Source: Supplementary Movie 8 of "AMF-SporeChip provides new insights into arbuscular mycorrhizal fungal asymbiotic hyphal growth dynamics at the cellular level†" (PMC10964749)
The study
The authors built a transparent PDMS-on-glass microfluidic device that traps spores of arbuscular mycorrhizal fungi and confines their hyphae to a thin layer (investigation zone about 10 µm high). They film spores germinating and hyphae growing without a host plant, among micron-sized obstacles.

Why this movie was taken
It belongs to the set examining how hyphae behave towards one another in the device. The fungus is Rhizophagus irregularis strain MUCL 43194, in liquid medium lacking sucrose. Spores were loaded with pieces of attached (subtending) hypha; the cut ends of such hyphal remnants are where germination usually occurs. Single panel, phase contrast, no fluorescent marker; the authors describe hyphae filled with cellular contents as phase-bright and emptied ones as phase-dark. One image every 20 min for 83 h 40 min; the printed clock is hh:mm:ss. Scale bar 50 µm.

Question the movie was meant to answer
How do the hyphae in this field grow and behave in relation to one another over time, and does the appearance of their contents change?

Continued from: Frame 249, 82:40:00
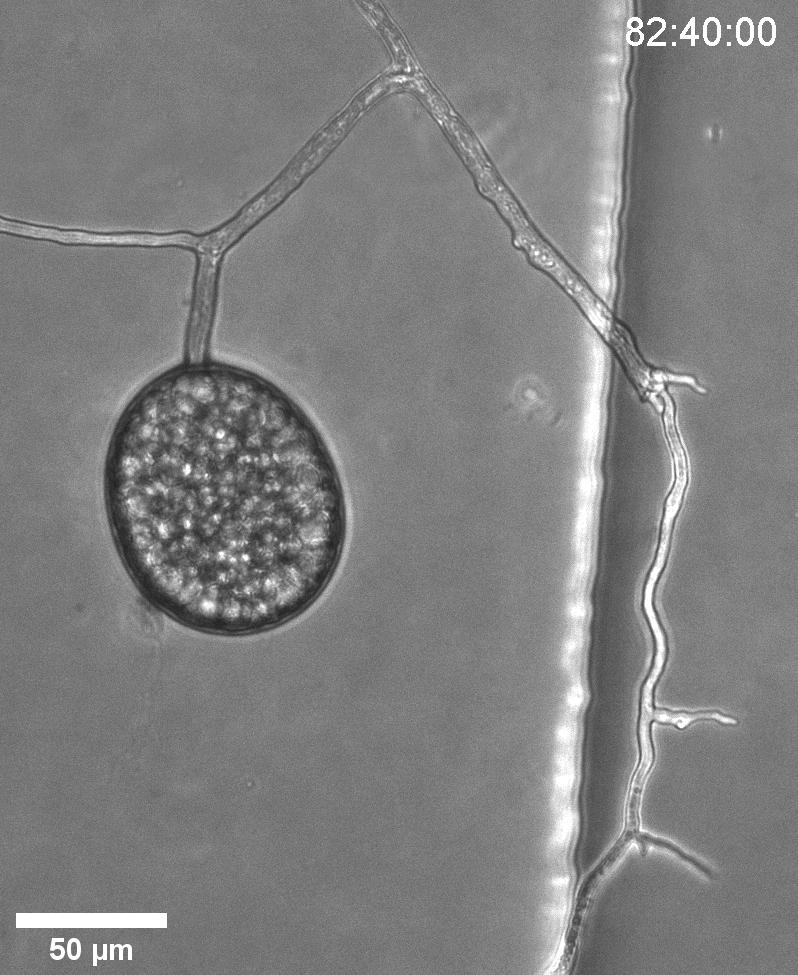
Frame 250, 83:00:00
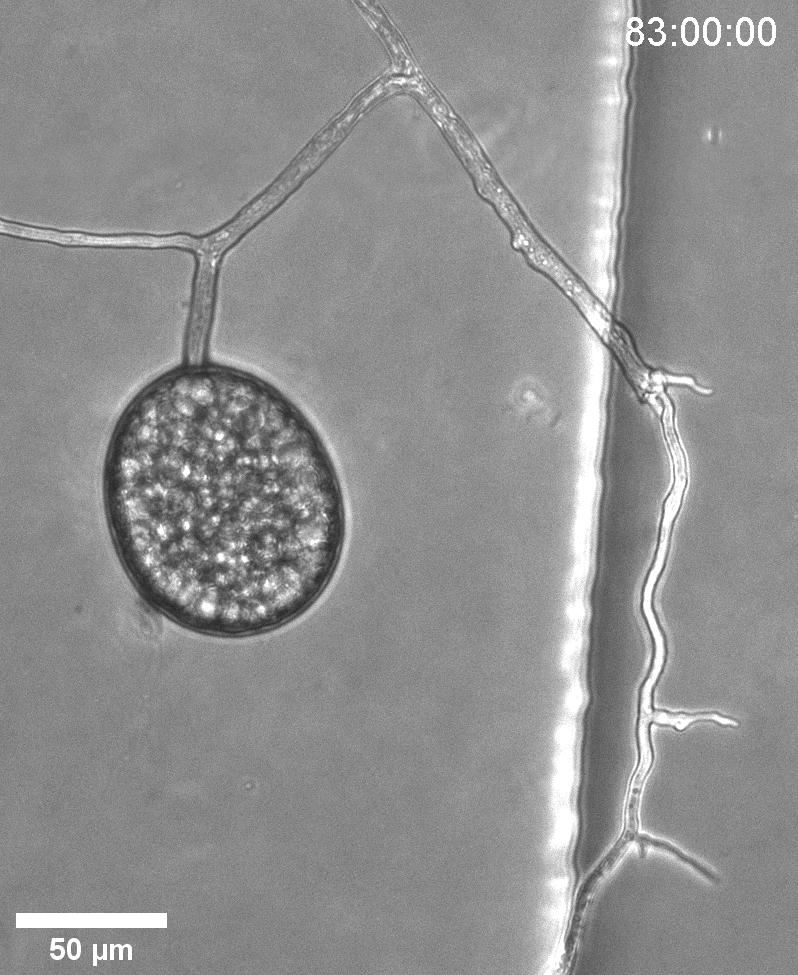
The fungus keeps extending, but unevenly between tips. In 20 minutes the outgrowth at the stump mouth gains about 2 µm, the lower side branch also gains about 2 µm, and the upper branch barely advances. The lower branch, farthest from the stump and still dull, has outpaced the better-filled upper one, so the ranking by distance from the old network in my last note does not hold. Irregular bursts at individual tips explain these rates more simply, although gains this small are close to the measuring limit.

The round beads, probably lipid droplets, that lined the stump hypha just before the chamber wall have mostly gone from that stretch, while others remain farther back. They have probably moved on or dispersed, but their disappearance and return in recent images means direction cannot be read. The runner's shaft stays phase-bright near the stump. The spore's larger globules match one to one, so its reserve shows no detectable loss.

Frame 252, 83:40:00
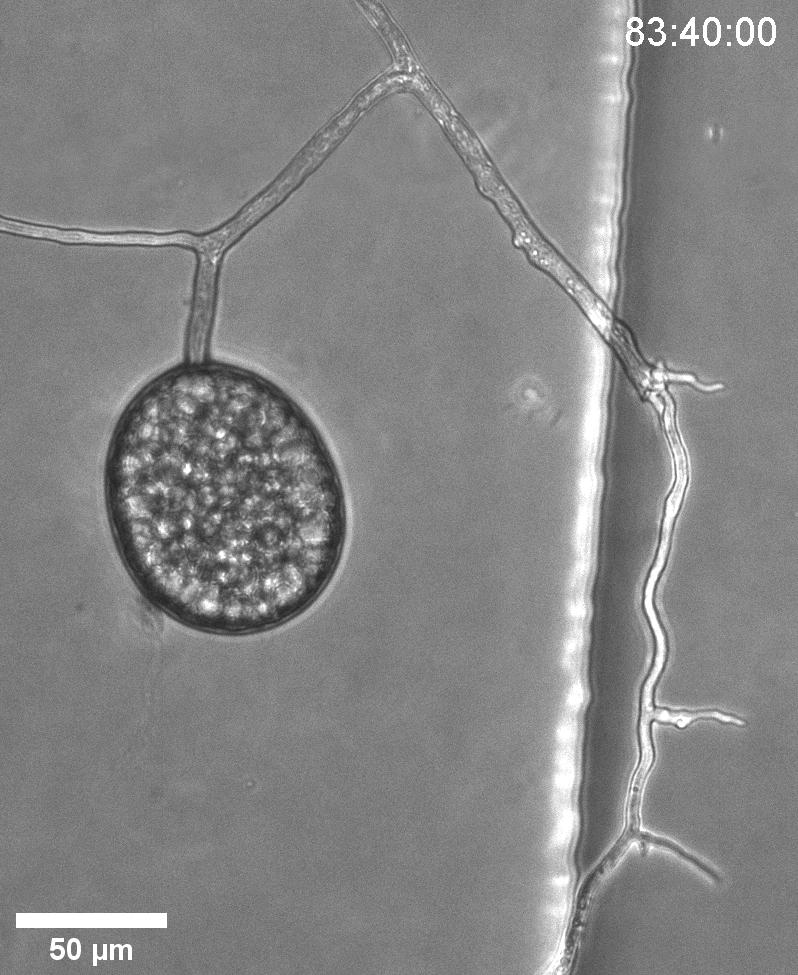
The fungus ends the movie still starting and extending new tips, most actively at the old stump. Over 40 minutes the hypha from the stump's bud gains roughly 3–4 µm, the nearer side branch about 2 µm and the farther one 1 µm or less. A new nub, only a micrometre or two high, appears on the bud at 83:20, and the shorter outgrowth along the runner's flank persists. The cut end has thus become a cluster of growing points. The ranking by distance from the stump returns after one interval's exception, so better supply near the old network remains possible, but so do irregular bursts. The tip of the bud's hypha has straightened away from its earlier bend, which suggests apical wandering rather than steering toward the runner.

The runner's stretch nearest the stump looks greyer, while its middle stays phase-bright. Cytoplasm may be thinning there as it feeds the tips, though slight refocusing could contribute. Round beads, probably lipid droplets, are again visible in the stump hypha near the chamber wall, fitting intermittent transport. The bulge on the nearer branch still has not lengthened. The spore keeps its size and larger globules, so the renewed growth has drawn little visible reserve.

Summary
This *Rhizophagus irregularis* fungus is a lipid-rich spore joined to old hyphae, with growth at tips and contents shifting through connecting tubes. A phase-bright bud swelled slowly at the cut end of one old hypha, a stump, gaining about 3.5 µm in 13 h. A runner hypha from out of view entered along the chamber wall at about 10:20, advanced at roughly 50–55 µm/h, turned toward the bud and touched it by 13:40. The bud then stopped growing, and by 14:20 it and the stump end had turned granular. Outward growth paused for about two and a half days. Contents still moved: the runner brightened by 22:40 while the spore's granular branch lost its dense contents, and round bodies collected at a branch junction from about 29:40.

Between 57:00 and 58:20 the runner abruptly lost most of its dense contents. A phase-bright front left the bud at 61:20 and was near the chamber wall by 66:40. Droplets, probably lipid, moved in bursts through the spore-side hyphae between 66:40 and 74:40, with beads reaching the stump hypha by 71:00. Two spurs on the runner became side branches. From 80:40 the bud itself sent out a hypha, with a second outgrowth beside it and a further nub at 83:20. The spore showed no clear depletion.

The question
The movie answers this largely. Two growing ends meet: a slow bud on a cut hypha and a fast runner that curves to it. Both stop extending on contact and stay joined by a narrow neck, and branching resumes only from about 77:20. The appearance of the contents clearly changes, with the runner's shaft phase-bright at 46:20, dull and granular at 58:20, and largely bright again by 66:40. Its far part remains dark and granular at 77:20.

Tip-to-tip fusion is the best explanation, because the runner was refilled from the bud's side. No open pore was resolved, however, and the runner's origin was never seen. The late turn suggests homing, but a single encounter cannot separate it from chance.

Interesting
First, the refilling front moved at a steady 30 µm/h, filled the tube without a visible second wall and passed a possible septum. Cytoplasm reoccupying an emptied hypha fits best; AM fungi are reported to do this by removing septa [PMC12712441]. A new hypha growing tightly inside the old one is not excluded. I am confident of the front but less so of its mechanism. Faster, high-resolution imaging with wall, membrane and nuclear stains would look for a second wall, a moving tip and nuclei crossing the contact.

Second, the refill began only two days after contact, and right after the runner's own contents had gone. Perhaps the join was sealed until then, or flow waited for the runner's cytoplasm to withdraw; this is a guess. Photobleaching or a tracer loaded in one partner would show when continuity begins.

Third, droplet passage preceded most visible branch growth, and the bud revived only afterwards, so delivered lipid may support new tips. The order is moderately clear; causation is a guess, and some droplets came from hyphae other than the spore's own. A neutral-lipid dye could trace delivery, and cutting the hypha on the spore side should reduce branching if it matters.

